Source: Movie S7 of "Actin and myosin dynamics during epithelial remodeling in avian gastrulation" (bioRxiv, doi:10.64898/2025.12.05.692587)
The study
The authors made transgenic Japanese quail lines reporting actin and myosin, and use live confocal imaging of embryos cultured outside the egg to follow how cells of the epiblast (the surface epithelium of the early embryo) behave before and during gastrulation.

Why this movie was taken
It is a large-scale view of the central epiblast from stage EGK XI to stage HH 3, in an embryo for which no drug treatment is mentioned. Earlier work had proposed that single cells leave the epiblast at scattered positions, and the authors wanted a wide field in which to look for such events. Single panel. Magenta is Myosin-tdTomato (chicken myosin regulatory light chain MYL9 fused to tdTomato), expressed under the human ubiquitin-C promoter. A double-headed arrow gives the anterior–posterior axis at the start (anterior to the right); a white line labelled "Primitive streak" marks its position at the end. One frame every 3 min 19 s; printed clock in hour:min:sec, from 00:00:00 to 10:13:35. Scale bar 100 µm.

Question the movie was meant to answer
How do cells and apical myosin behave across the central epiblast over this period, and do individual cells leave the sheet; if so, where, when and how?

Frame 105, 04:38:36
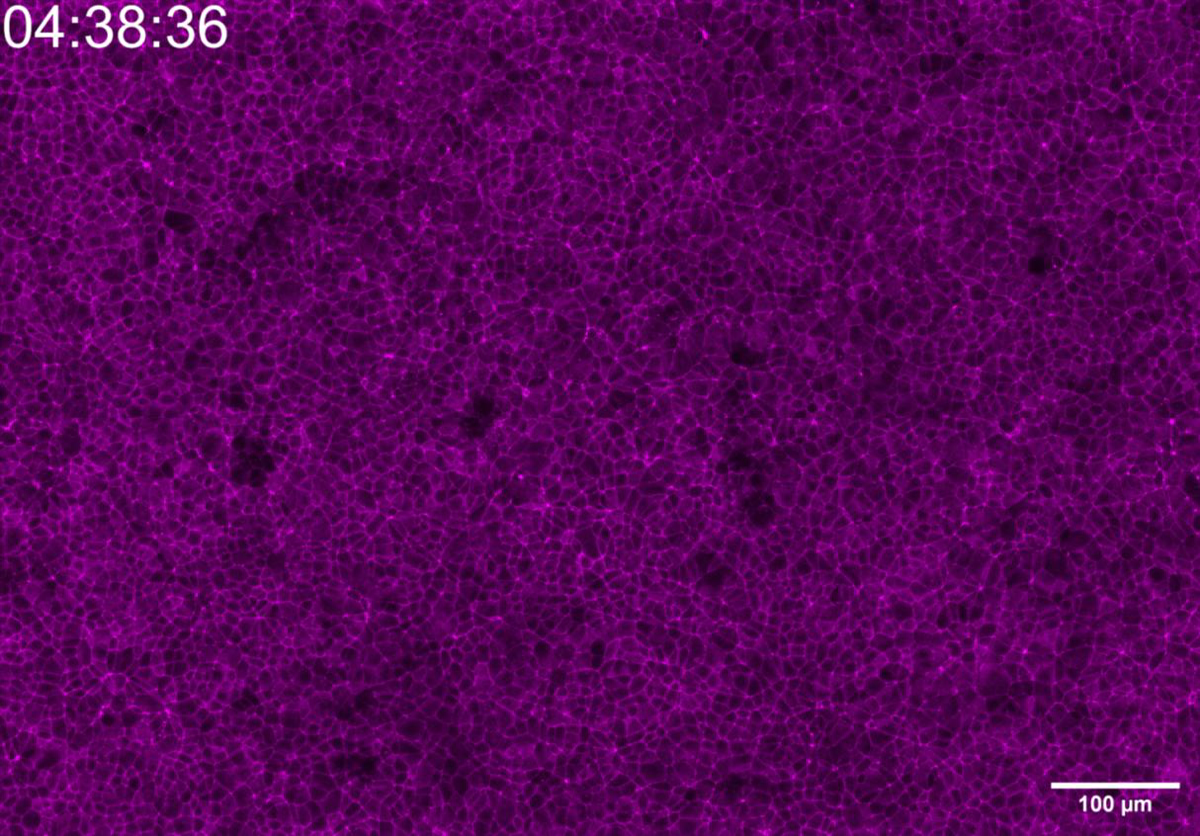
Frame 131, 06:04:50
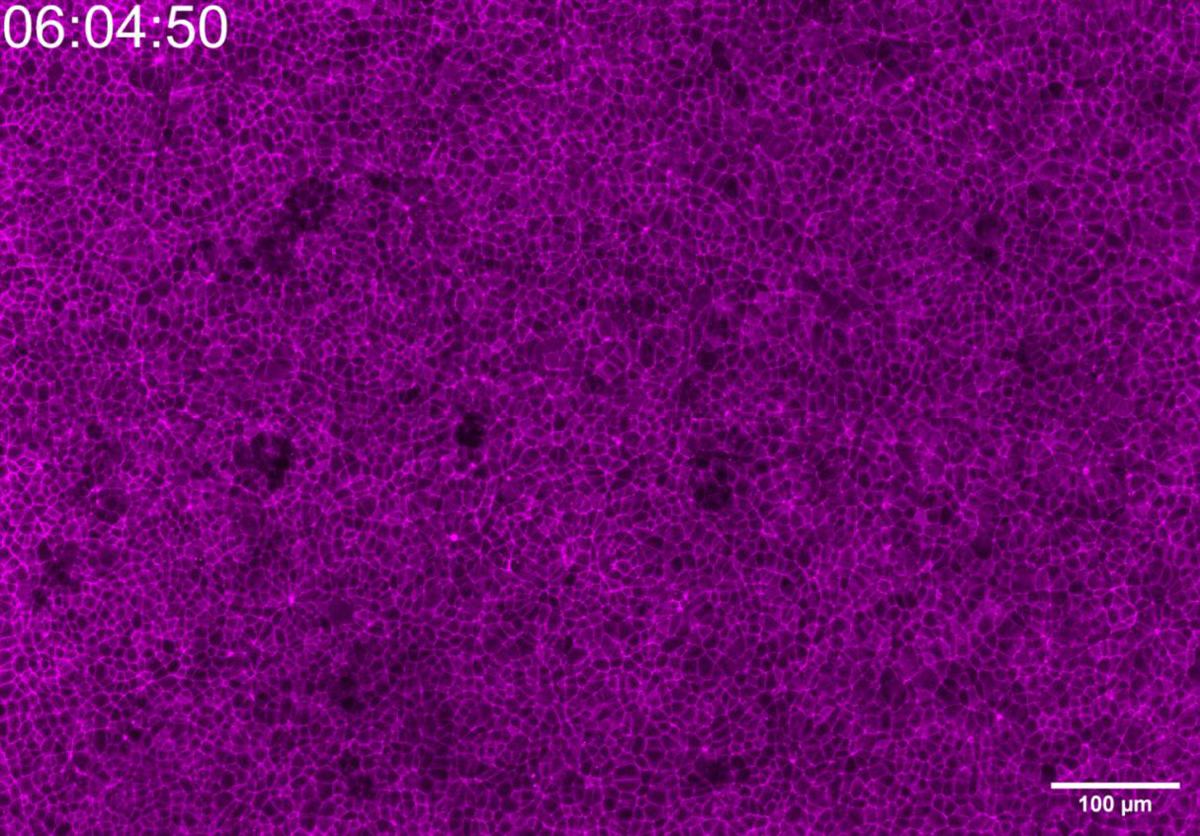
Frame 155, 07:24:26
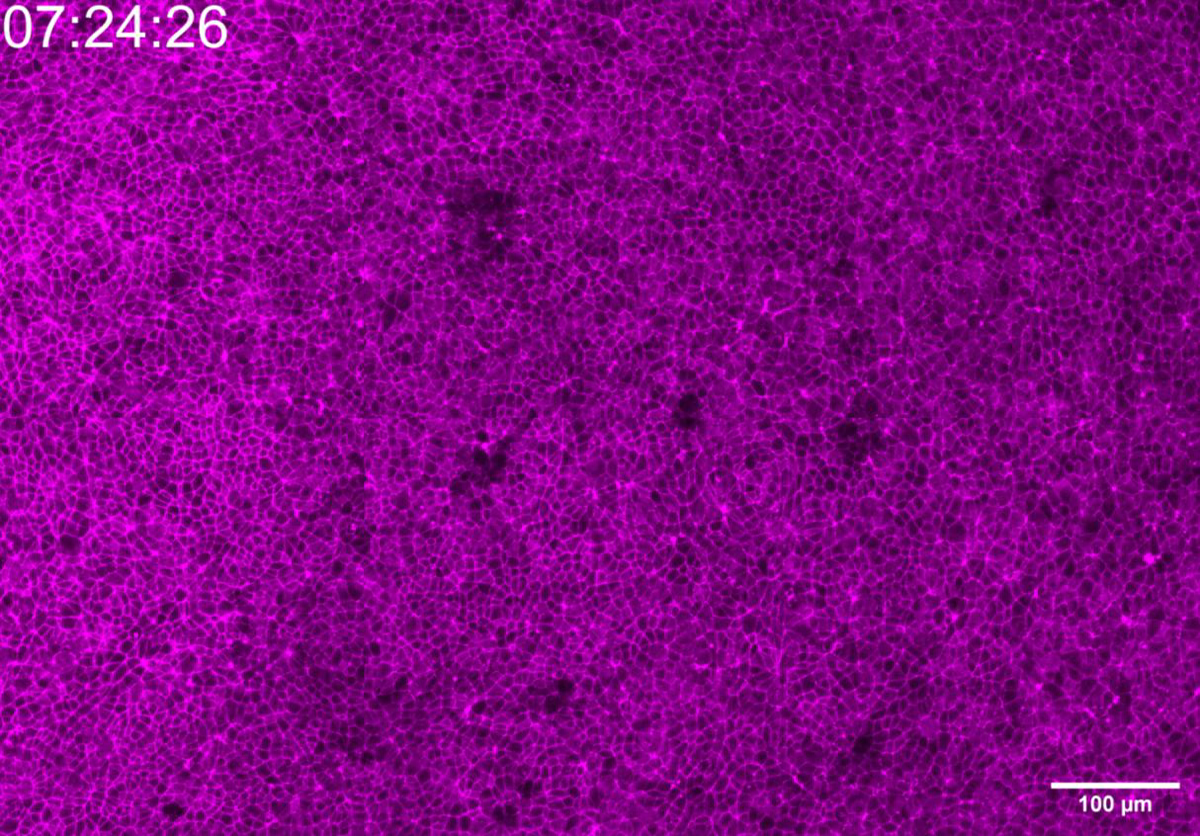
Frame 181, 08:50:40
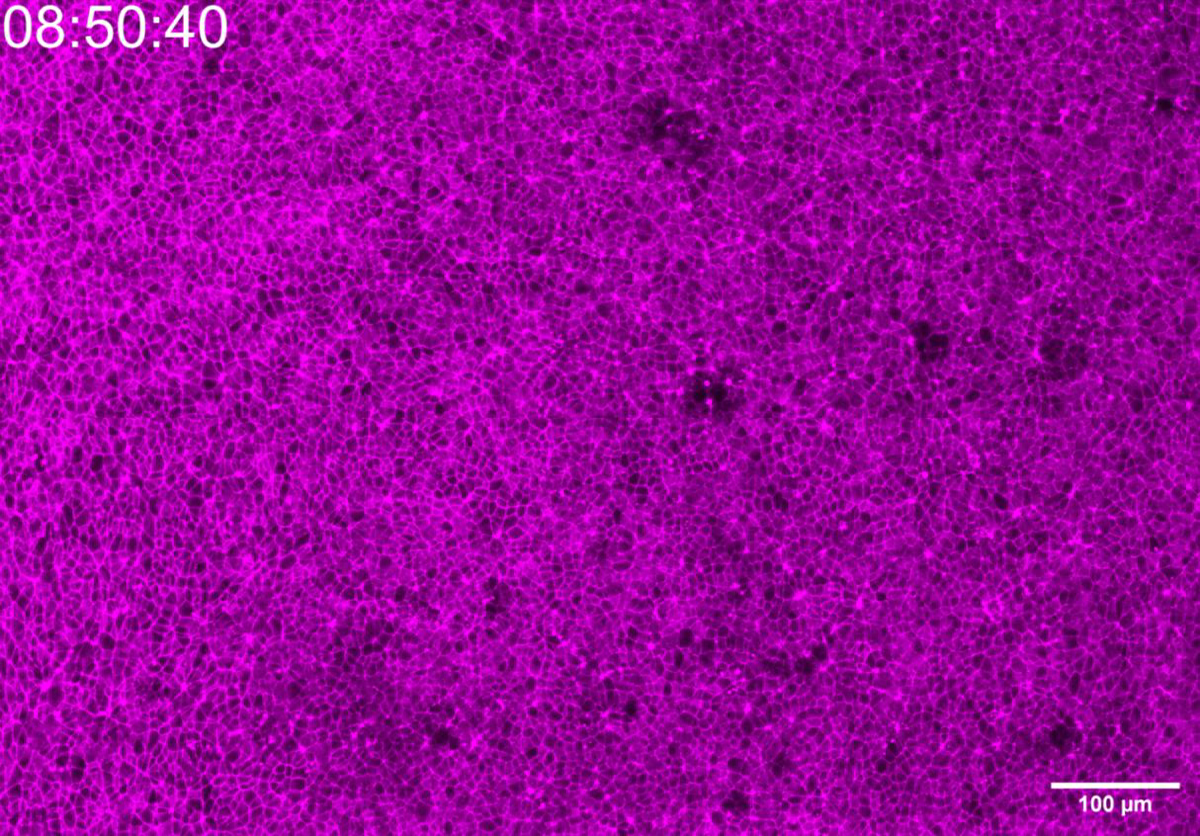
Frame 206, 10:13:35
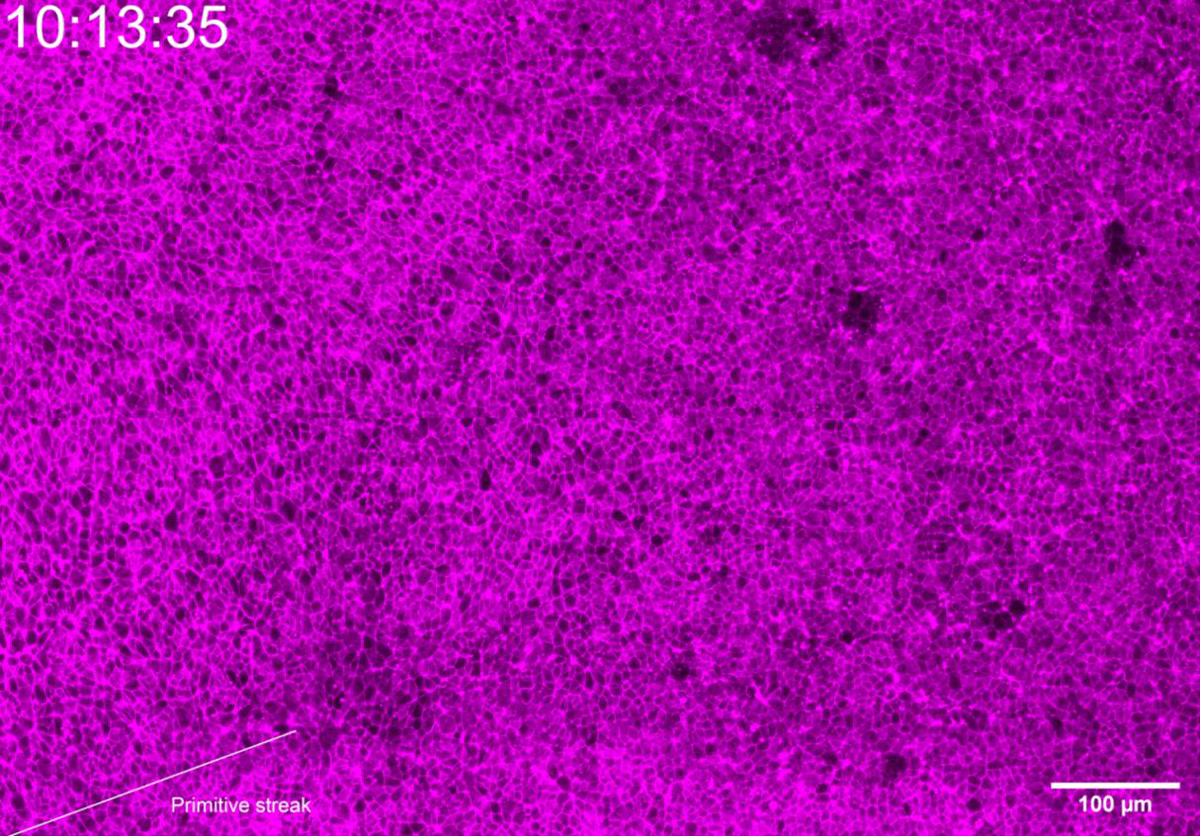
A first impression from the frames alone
A second wave of compact myosin foci appears while the anterior tissue is being compressed. Seen: compact bright foci are scarce at about 05:20-06:05. They are numerous again at about 06:58-08:34 across the central and anterior sheet, outside the dark patches as well as inside them. This is the period when tissue ahead of the advancing posterior cells shortens most. The notes describe the first burst in detail but not this one. Inference: foci could mark crowding-driven loss of apices, compressed vertices or a rise in cytokinesis, so this is a better time and place to look for missed single-cell exits than the quiet early sheet. Established: crowding can trigger cell elimination in other epithelia. Overall brightening makes spots easier to see, so the increase may be partly apparent.

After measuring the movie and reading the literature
Late myosin spots: mostly brightening, slight anterior rise
In one quail embryo, the apparent second wave of bright myosin spots is mostly explained by the whole image getting brighter; a smaller rise remains in the anterior tissue, but it appears across a break in the recording and shows no sign of being caused by crowding.

Tests first. The claim needs a brightness-corrected count (run), the same tissue followed (run), a match to local compression (run; not in the predicted direction) and the fate of each focus (cannot be run: one channel, no depth, no nuclear or death marker).

The first reader saw compact myosin foci return at 06:58-08:34 over the central and anterior epiblast as it was compressed, and suggested crowding-driven loss of apices, compressed vertices or cytokinesis.

Most of the visible increase is brightness. The sheet brightens throughout, fixed-threshold spot counts climb steadily, and quiet frames merely rescaled to later brightness give about 91-106% of the real counts. Scored against neighbouring junctions and cell interiors, the fixed middle third shows no rise; the anterior third goes from 12.7 to 22.7 strong foci per frame and back to 14.2. The detector finds the early burst and 96-100% of injected spots there, but is blind in the saturated posterior. Following one anterior tissue region, density is 4.45, 3.93 and 4.02 up to frame 147, then 6.83 and 7.96 per 100,000 px2; compaction alone adds little.

That step falls exactly on an unmarked discontinuity at frames 147/148, which differ about as much as frames several intervals apart. It also creates a false peak of new foci. Lost time and refocus cannot be told apart, so the timing of the rise is uncertain.

Compression is not supported as the cause. Area shrinks mainly from 04:30 to 07:00 and is nearly constant in the window, although the anterior still shortens along its axis. With the break excluded, foci tended to be commoner where tissue was less compressed (4 of 4 tests), but not reliably (shift-null p 0.05-0.13).

The identity of the foci is inferred. Of 20 late anterior onsets, about 6 look like brief bars or dots and about 4 like persistent compact spots; about 10 are unassignable. Of 20 quiet onsets the figures are 4, 4 and 12, so no class is shown to surge. The brief bars resemble cleavage furrows (Fig. 2); the compact spots resemble the apoptotic plaques of Fig. 3 and Supplementary Fig. 3. The paper already reports numerous extrusions in this movie once movements begin, and attributes scattered extrusions to apoptosis.

So, in one embryo, a small anterior rise lies under a large apparent one. Cytokinesis and apoptotic apex loss are plausible contents, crowding is unsupported, and nothing here shows missed mesendoderm exits. What remains new is the corrected count and the warning about the break.

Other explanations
1. Crowding-driven exit. For: anterior tissue still shortens along A-P by 3.6-5.0% per half hour at 07:00-08:30; crowding drives extrusion in other epithelia. Against: area loss peaks at 04:30-07:00 and is -0.7 to +1.8% per half hour in the window, although a delayed response to earlier shrinkage is not excluded by timing alone. Across tiles, focus onsets correlate positively with area change, i.e. more foci where less compressed: with the break removed, rho 0.28 (276 onsets, 80 tiles) and 0.39 (134 onsets, 32 anterior tiles); preceding strain 0.33 and 0.43. Shift-null p 0.05-0.13, so no reliable association, and 0 of 4 tests has the predicted sign. 0.06.
2. No real rise: brightening plus refocus at the break. For: step coincides with 147/148; middle third shows no fixed-frame rise. Against: anterior intensity is nearly flat across the break (110 to 112) and the rise persists to frames 154-160. 0.35 as the whole story.
3. More divisions only. For: onsets lasting 2 frames or fewer go 1.6 to 3.6 (middle) and 1.2 to 4.8 (anterior) per frame, persistent ones only 5.2 to 6.4 and 3.8 to 5.0 (117-129 vs 150-160). Against: faster flow and poorer frame matching (0.86 to about 0.77) shorten tracks; persistent spots also occur. 0.2.
4. Missed mesendoderm ingression. No test here identifies it. The authors saw ingressions only before movements began, and caspase inhibition abolished virtually all later anterior extrusions. 0.02.

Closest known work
Nearest: source preprint 10.64898/2025.12.05.692587 (opened): same movie; reports scattered apoptotic extrusions during gastrulation movements and myosin at cleavage furrows. Left as new: only the brightness-corrected count in this one movie and the 147/148 break.
PMC7511600 (opened, passages): review proposing overcrowding as a possible trigger of exit at the avian streak; not the anterior sheet, not tested.
PMC12571905 (opened, passages): crowding-induced live-cell extrusion in other epithelia.
PMC10171865 and PMC12137940 (search results only): mouse streak ratchet ingression; avian tissue flows.

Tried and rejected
My own earlier statement that the rise starts before frame 147 (fixed anterior third: 14.2, 17.8, then 23.8) is withdrawn: following the same tissue there is no rise before the break. Ratio to local mean brightness was rejected as sole test because clipping lowers late counts. The sharp onset peak near 07:05 is track breakage: 100 onsets and 101 ends at 147/148. Lifetime sample (5+ frames in 45% of 29 late onsets against 20% of 15 quiet) is small, straddles the break, and is contradicted by full tracking (persistent fraction 0.42-0.56 late against 0.62-0.63 quiet). First strain test (rho +0.22 to +0.23, p 0.02) included the break and ignored tile correlation; replaced by a check. Two scripts failed or gave no output and were rerun.

